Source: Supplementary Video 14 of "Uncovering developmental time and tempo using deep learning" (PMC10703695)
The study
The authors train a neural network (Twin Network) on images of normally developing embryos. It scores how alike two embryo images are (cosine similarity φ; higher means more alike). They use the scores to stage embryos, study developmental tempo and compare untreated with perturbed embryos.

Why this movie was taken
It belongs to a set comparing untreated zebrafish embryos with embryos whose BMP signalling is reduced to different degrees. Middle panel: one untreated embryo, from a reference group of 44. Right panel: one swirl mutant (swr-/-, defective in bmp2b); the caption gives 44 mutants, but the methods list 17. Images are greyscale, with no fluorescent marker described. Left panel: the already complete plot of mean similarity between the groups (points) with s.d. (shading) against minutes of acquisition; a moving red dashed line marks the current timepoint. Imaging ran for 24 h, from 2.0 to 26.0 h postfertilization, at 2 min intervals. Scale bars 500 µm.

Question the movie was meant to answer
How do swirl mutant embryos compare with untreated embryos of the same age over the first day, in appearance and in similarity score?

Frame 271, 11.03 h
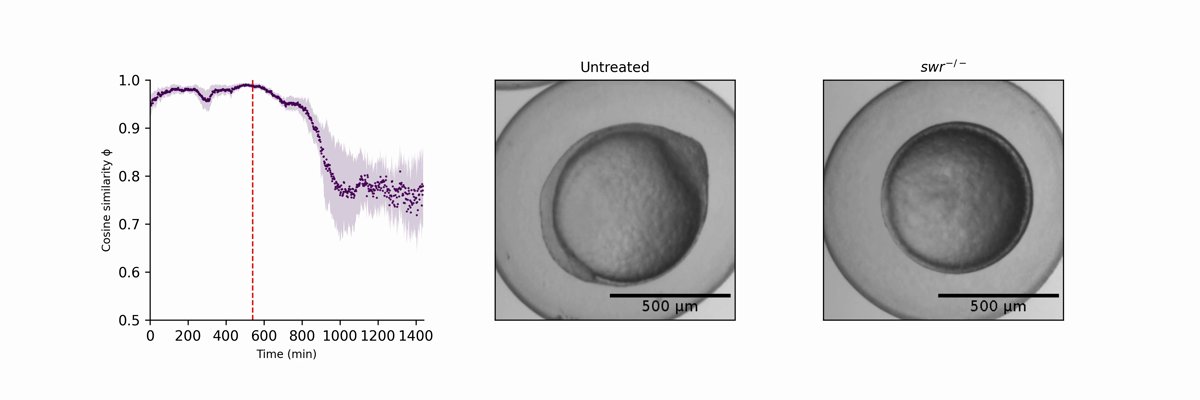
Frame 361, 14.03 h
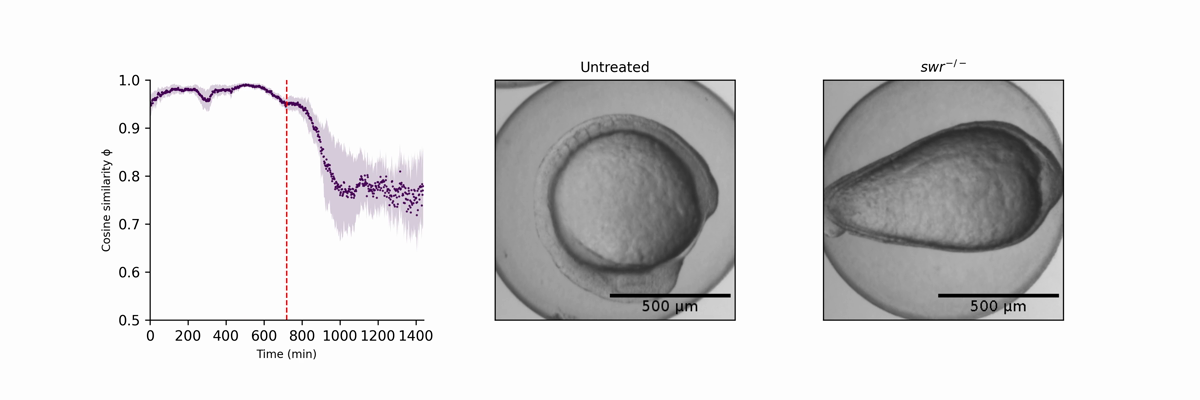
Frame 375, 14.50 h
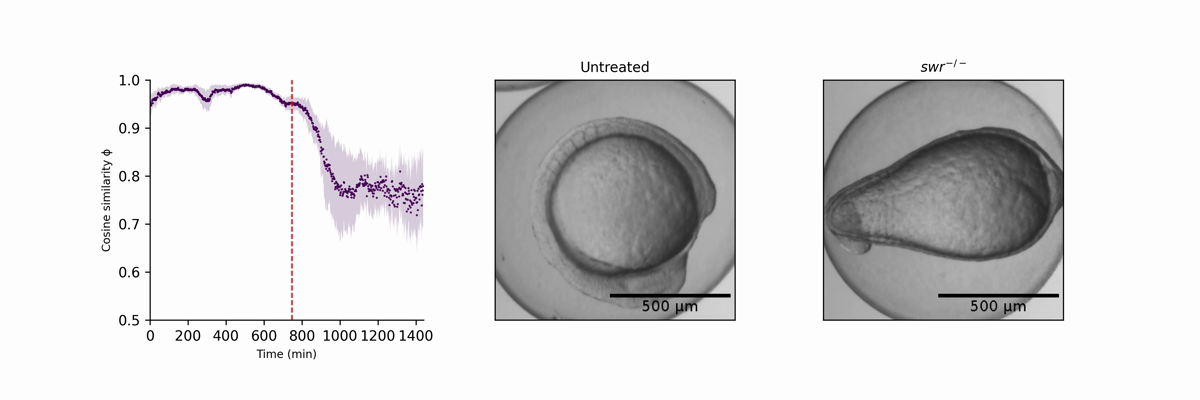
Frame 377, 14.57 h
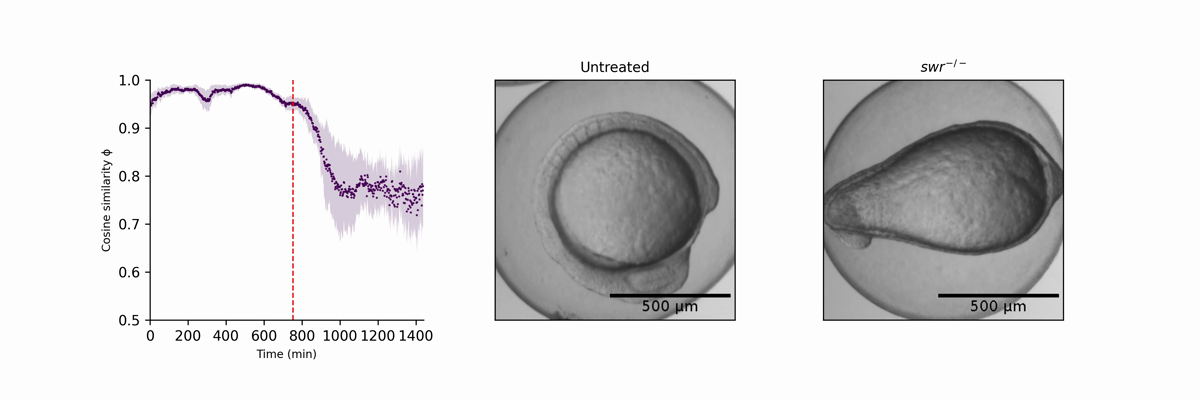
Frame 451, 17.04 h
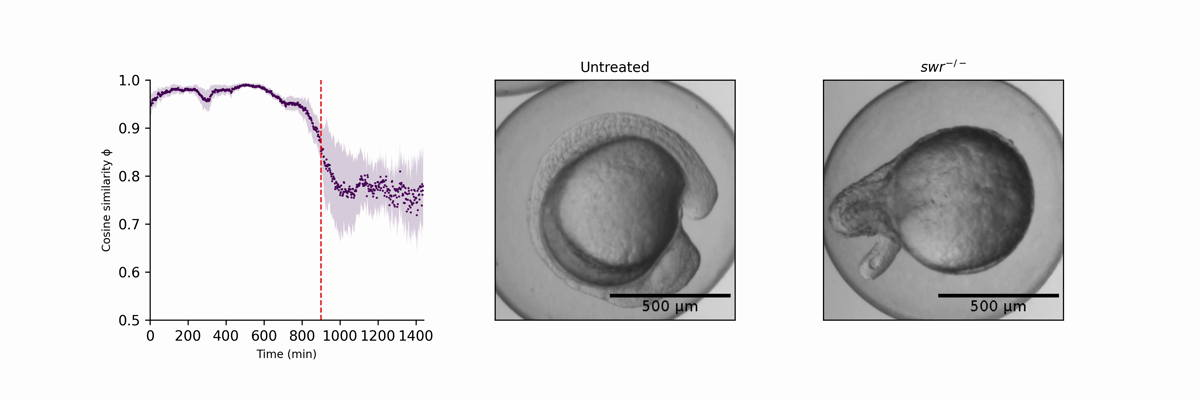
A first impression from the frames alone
Elongation reverses as the broad-end tissue leaves the outline, with the yolk intact. From about 12.3 to 15.0 h the frames show thickened tissue at the broad end, drawn into a corner against the chorion while the embryo fills the field at about 1 mm. By 15.7 h that corner is gone, the broad end is smoothly round, and the yolk is already drawing back from the narrow pole. By 17 h it is nearly spherical. From other work, dorsalized embryos constrict the yolk with encircling somites, and swirl mutants are reported to lyse near 16 h (PMC2629815). The near coincidence suggests that the broad-end tissue and the constricting band are mechanically coupled. An anchor at the broad end may give way, letting the band slip poleward and relieve the yolk instead of bursting it. A roll that hides the broad-end tissue is the main alternative.

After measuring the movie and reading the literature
Stretched mutant fish embryos return to round
Five of five zebrafish embryos with missing or reduced BMP signalling stretched into an oval or teardrop and then rounded up again, and in one of them the yolk rounded although the tissue at the broad end never flattened, so loss of that tissue is not needed for rounding.

Two tests that would settle the mechanism are missing: a force or ablation experiment, and a clean timing of cap loss against rounding in several swirl embryos. Only one swirl embryo is available, and its one timing test partly favours the first reader.

The observation is real. The swirl embryo stretches to nearly fill its chorion, carries a pointed cap at the broad end, and becomes a ball with no visible leak. The largest circle inside it shrinks to 284 µm at 13.6 h and recovers to 320 µm by about 17.3 h; the untreated embryo shows no such dip. All five low-BMP embryos seen, one per movie, stretch and then round.

The suggested cause, an anchor at the broad end giving way, is not supported. In swirl, order alone does not decide: cap height starts falling as rounding begins and is half lost at 14.8 h, before half-rounding at 15.5 h, although the cap is clipped and its height includes teardrop shape. The related embryos speak more clearly. In the BMP-inhibited, C5 and C4 embryos half-rounding comes first, and the cap stays above 50 µm until 60, 91 and 89% of roundness has returned. In C3 the anterior tissue never flattens, yet the yolk is round by eye. Losing the broad-end tissue is therefore not needed for rounding. In swirl the broad yolk pole hardly moves while the cap goes (427, 425, 422 µm from the chorion centre); the narrow end empties.

A large roll is unlikely. Surface texture stays within about 6.5 degrees of the yolk centre, and the tracker recovers synthetic tilts, though tracking of real texture is imperfect.

Rounding is not shown to spare the yolk. The BMP-inhibited embryo rounds and then bursts at 18.0-18.2 h. It is the only one of five seen to burst.

What drives rounding is untested. I infer that somite and tail tissue closes around the narrow pole and pushes yolk back, because a segmented mass replaces the yolk-filled neck. Passive relaxation and chorion confinement remain possible.

The source paper gives similarity curves, an oval and a lysed embryo, but no account of this reversal in what I read (Fig. 4, Extended Data Fig. 6, text, Supplementary Information, peer review file). Elongation, yolk constriction by expanded somites, and lysis near 16 h are already known. What remains new is the timed return to a ball and its independence, in C3, from loss of the broad-end tissue; the original mutant papers could not be checked. This is a modest extension of a known phenotype.

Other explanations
1) Broad-end anchor gives way and relieves the yolk. For: in swirl the cap half-loss precedes half-rounding (383 against 405), and the cap touches the chorion/panel edge. Against: R is already rising from 349; broad yolk pole shows no recoil; 3 of 3 other embryos with cap loss show the reverse order and C3 rounds without loss; the -BMP embryo rounds and still bursts at frames 481-485 (18.0-18.2 h), so rounding did not save it. Likelihood about 0.1. 
2) Roll or tilt hides the tissue. Texture relative to the yolk centre shifts up to 6.5 deg (transverse axis) and 5 deg (long axis) over 361-431; synthetic tilts of 1.5 and 4 deg per step are recovered; a bump on the upper outline stays in profile. Weakness: real texture correlation averages 0.74 with minimum 0.49, and a small tilt of 5-6 deg is itself measured. Likelihood about 0.07. 
3) Yolk leak: none visible and the inscribed circle grows. About 0.03. 
4) Chorion confinement pushes the embryo back: swirl spans nearly the whole chorion; C3 and C5 round with space at the broad end. About 0.2 as a contributor in swirl, untested. 
5) Passive relaxation after extension ends rather than an active squeeze: about 0.4, cannot be separated here.

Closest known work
Nearest: PMC3907431 (opened, passages): expanded anterior somites in swirl and somitabun constrict the yolk and cause bursting; swirl is more elongated at bud to early somitogenesis. Same elongation and constriction. PMC2629815 (opened, passages): swirl embryos lyse at the 13-14 somite stage, around 16 hpf, due to pressure on the yolk. Same mutant and time; the swirl embryo here rounds and stays whole. PMC10250202 EmbryoNet (opened, passages): same group and swirl line, severity classes, no reversal in passages returned. PMC6776368 (opened, passages): spindle-like bud-stage shape after reduced Bmp2b secretion, no time course of rounding in passages. What is left as new: the timed return to a ball in five embryos, and that the broad-end tissue can persist through it. The original 1996-1997 mutant papers were not opened, so earlier description there is not excluded.

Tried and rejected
Tip-to-tip length: panel edge clips the swirl embryo. Neck width and all-mutant measurements: not done; one swirl embryo is available. A cap height free of teardrop geometry and panel clipping, needed to settle the order in swirl, was not obtained. Automatic half-cap time for C3 (frame 317) was rejected because its cap grows later. C3 radius is partly unreliable: R rises from 317 to about 330 µm by frame 381 and then plateaus, but at and after frame 451 two segmentations disagree (314 against 340 µm), so its R recovery times are not used; rounding there also rests on the pictures. Isolated failed frames in C3/C4 were screened out. First texture tracker failed on a library argument and was replaced. Fixed-axis kymographs are not corrected for crop shifts. My earlier statement that the order was the same in every embryo was wrong and is withdrawn.

